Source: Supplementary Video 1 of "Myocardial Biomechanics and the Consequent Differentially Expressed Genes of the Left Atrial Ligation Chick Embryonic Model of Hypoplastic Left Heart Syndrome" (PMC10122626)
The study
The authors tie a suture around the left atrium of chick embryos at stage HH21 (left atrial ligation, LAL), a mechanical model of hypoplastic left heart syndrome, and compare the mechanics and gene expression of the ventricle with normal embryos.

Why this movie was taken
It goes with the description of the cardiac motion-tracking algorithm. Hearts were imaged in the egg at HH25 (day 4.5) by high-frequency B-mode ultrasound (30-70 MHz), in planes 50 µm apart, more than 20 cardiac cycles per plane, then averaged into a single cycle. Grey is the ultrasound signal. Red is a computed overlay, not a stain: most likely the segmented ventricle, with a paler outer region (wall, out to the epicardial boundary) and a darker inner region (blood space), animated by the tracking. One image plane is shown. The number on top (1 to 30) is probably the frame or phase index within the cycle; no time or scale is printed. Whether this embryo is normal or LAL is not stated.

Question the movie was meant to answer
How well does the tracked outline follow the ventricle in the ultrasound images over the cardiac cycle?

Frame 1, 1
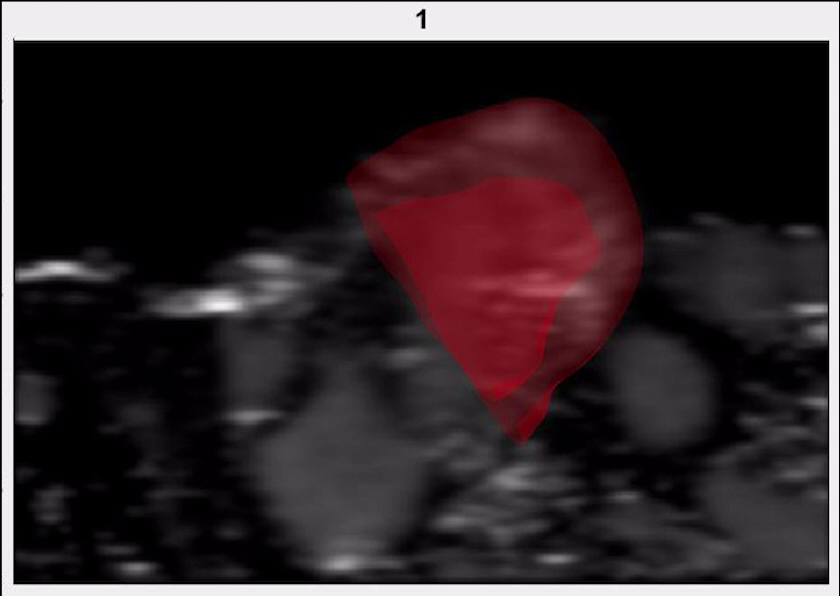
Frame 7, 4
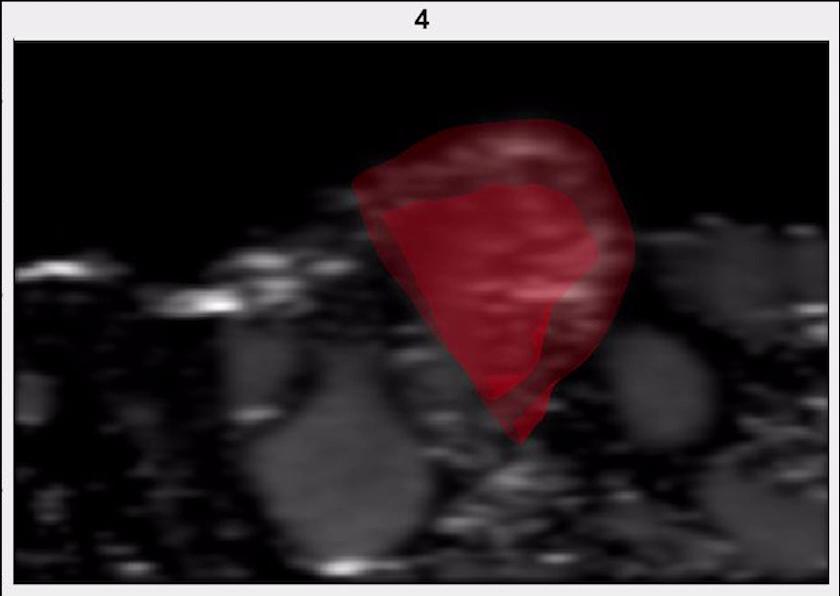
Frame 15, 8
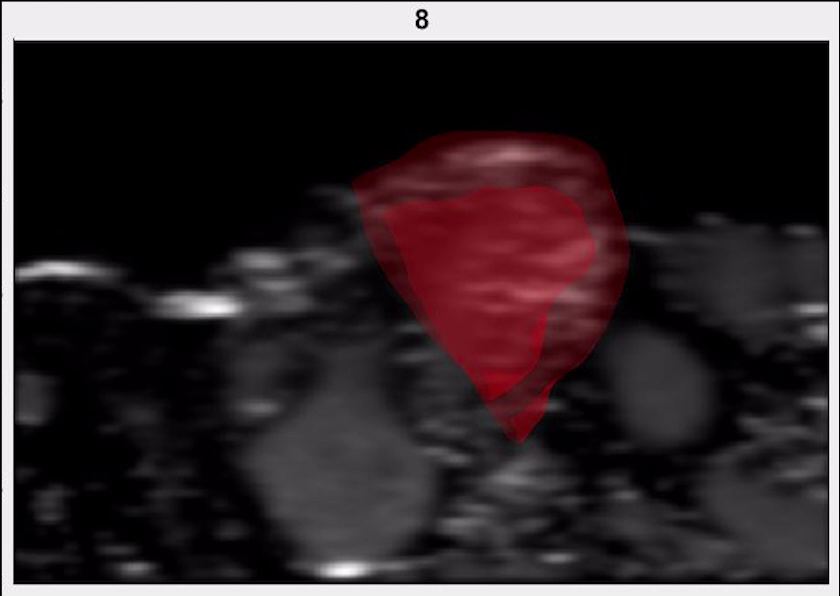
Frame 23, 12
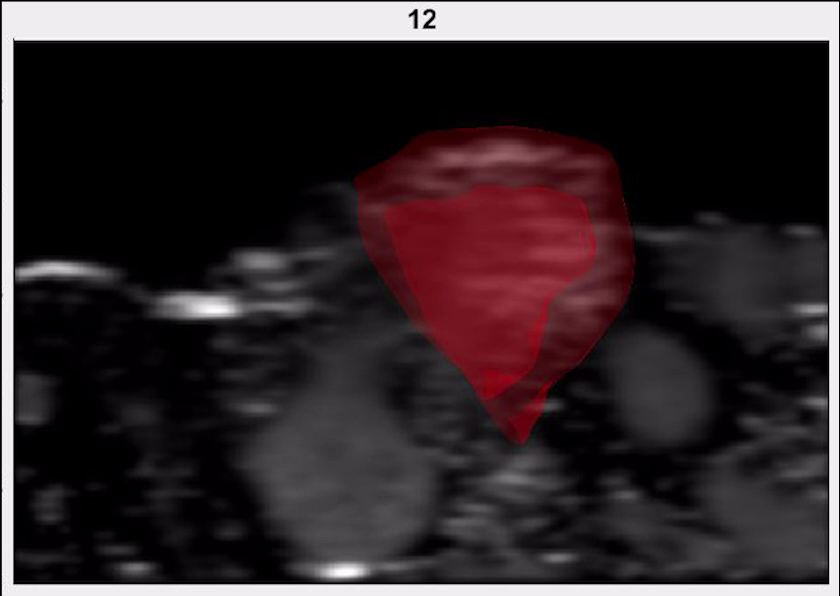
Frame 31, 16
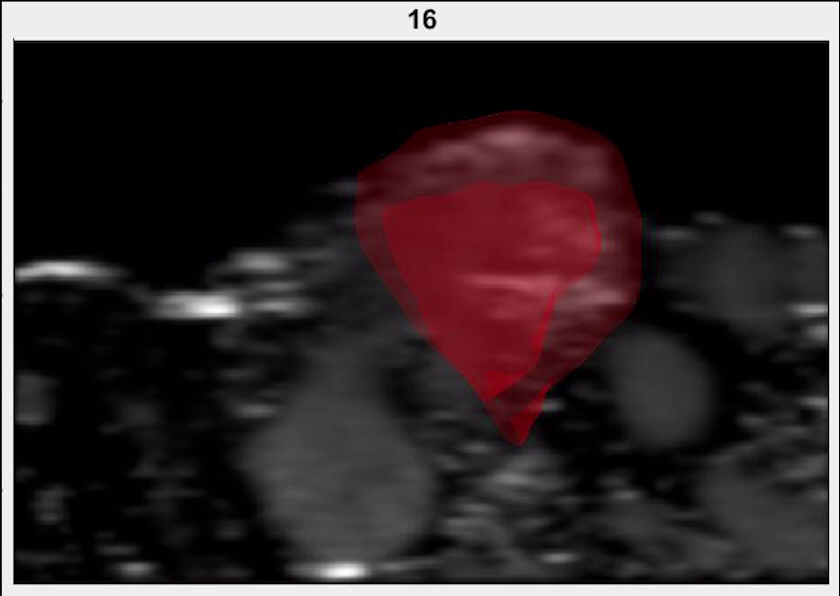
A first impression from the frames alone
The modelled wall thins in contraction and rethickens in relaxation, opposite to solid muscle. Seen: from clock 1 to 8 the outer border at the dome moves in several times as far as the inner border, so the modelled wall loses about a third of its thickness. It regains most of this by clock 20. Established: compact muscle thickens as it shortens, and a trabeculated wall holds blood between its strands. Inference: the 'wall' here may behave as a blood sponge that is squeezed after the central cavity, since most blood-space loss comes before clock 1 and most wall loss after it. If so, strain or ejection taken from the inner outline would miss expelled blood. A lagging or over-smoothed inner border would look the same.

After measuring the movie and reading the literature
Tracked embryonic heart wall thins while contracting
In one ultrasound plane of one chick embryo heart, the region outlined as wall gets about a quarter thinner as the ventricle empties and then thickens again; whether blood is squeezed out of a spongy wall or the inner outline misses the true inner surface is untested.

What is untested comes first. This is one plane of one averaged cycle in one ligated embryo. Nothing here can measure blood in the wall, wall volume, or a normal heart, and neither other movie contains images. So the thinning is seen; its cause is not shown.

A wall of solid muscle should thicken as it shortens, because muscle hardly changes volume. The outlined wall does the opposite. At the dome it falls from 77.0 to 56.5 px between phases 1 and 8 and is back to 73.7 px by phase 20. It thins in 37 of 37 dome columns, by 9-36%. The right wall thins less, and the lower right wall not at all. The dome also thickens slightly in early contraction and thins slightly in late filling, as muscle would. Wall and blood-space areas each lose about 25%, the blood space first: 77% of its loss, against 27% of the wall's, is over by phase 1.

It is not only a drawing effect. The raw tissue edge moves 29 px. Flow on grey with the overlay seam removed puts outer wall movement at 24.6 px and inner at 11.6 px, with outer ahead in 21 of 21 columns; noisy thickening controls were never mistaken for thinning. But the grey's inner movement exceeds the overlay's 7.3 px, so the overlay may exaggerate. Profile matching near the inner border was scattered.

Three causes stay open. The wall may be a sponge whose blood is squeezed out late: the paper did not model trabeculae and says its wall probably includes some. Conserved tissue would need through-plane lengthening, unlikely beside contractile strains and large modelled volume loss (inference). Or the inner border, shown segmented at end-systole and carried by smoothed tracking, does not follow the true surface. Or curved tissue slides through the plane, which my controls did not test. Brightness does not decide. I give expelled blood as the main cause about 35%.

Fig. 2 shows apparently this plane and identifies a LAL embryo, without remarking on the wall. Fig. 1 confirms the workflow. Strain was taken near the epicardium, so it does not rest on the inner outline. By eye, the model movies' rims thicken in contraction.

The nearest opened paper finds that human trabecular recesses empty more than the cavity. What is left as new is one embryonic example with unproven cause.

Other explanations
1. Ill-defined or over-smoothed inner border (about 35% as main cause). For: segmentations are shown at end-systole only, then animated by Fourier/B-spline-smoothed tracking; smoothing lost isovolumic phases; the method paper reports stroke volume underestimated in one fetal heart without extra input; grey flow gives more inner movement than the overlay. Against: outer still exceeds inner in 21 of 21 columns, and thickening controls never looked like thinning. The flow also regularises and follows echoes, which need not be the inner border. 2. Through-plane motion or oblique section (about 25%). For: one plane; echoes appear and vanish. My controls do not include through-plane motion. Against: dome, corner and right wall thin together. 3. Outer border leaving the tissue (under 5%): it sits 8-15 px outside the half-level edge, but that edge itself moves 29 px. 4. True thinning of compact muscle: very unlikely, since muscle is nearly incompressible (established).

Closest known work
Nearest: PMC11192606 (opened), adult human hearts with excess trabeculation; recesses between trabeculae ejected more than the central cavity (61 vs 44%), and counting them as wall lowers stroke volume. Same idea; differs in species, stage and method, and trabecular and compact tissue areas there grew in systole. Left as new: only the seen thinning of a tracked wall in one HH25 LAL plane. PMC13719028 (opened): porous embryonic ventricle model; expects squeeze flow from deep pores, has no active contraction. PMC6889516 (opened): same group, HH25 chick, one segmentation tracked, trabeculae disregarded; no wall thickness over the cycle in passages read. PMC8298253 (opened): LAL flow, trabeculation removed. PMC7595231 (opened): tracking method. PMC4948049 (opened): no passage on squeezing. PMC9203006: not opened.

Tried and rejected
Overlay threshold artefact: rejected, 3 of 3 thresholds agree. Outer border detached from tissue: rejected as cause. Flow unable to see thickening: rejected for in-plane motion, with and without noise; not tested for through-plane motion. Wall brightness as blood marker: uninformative. Phase detection from the title strip failed, so the supplied frame-clock table was used. Automatic FE silhouettes were clipped by the mask and discarded; the rim comparison is by eye.

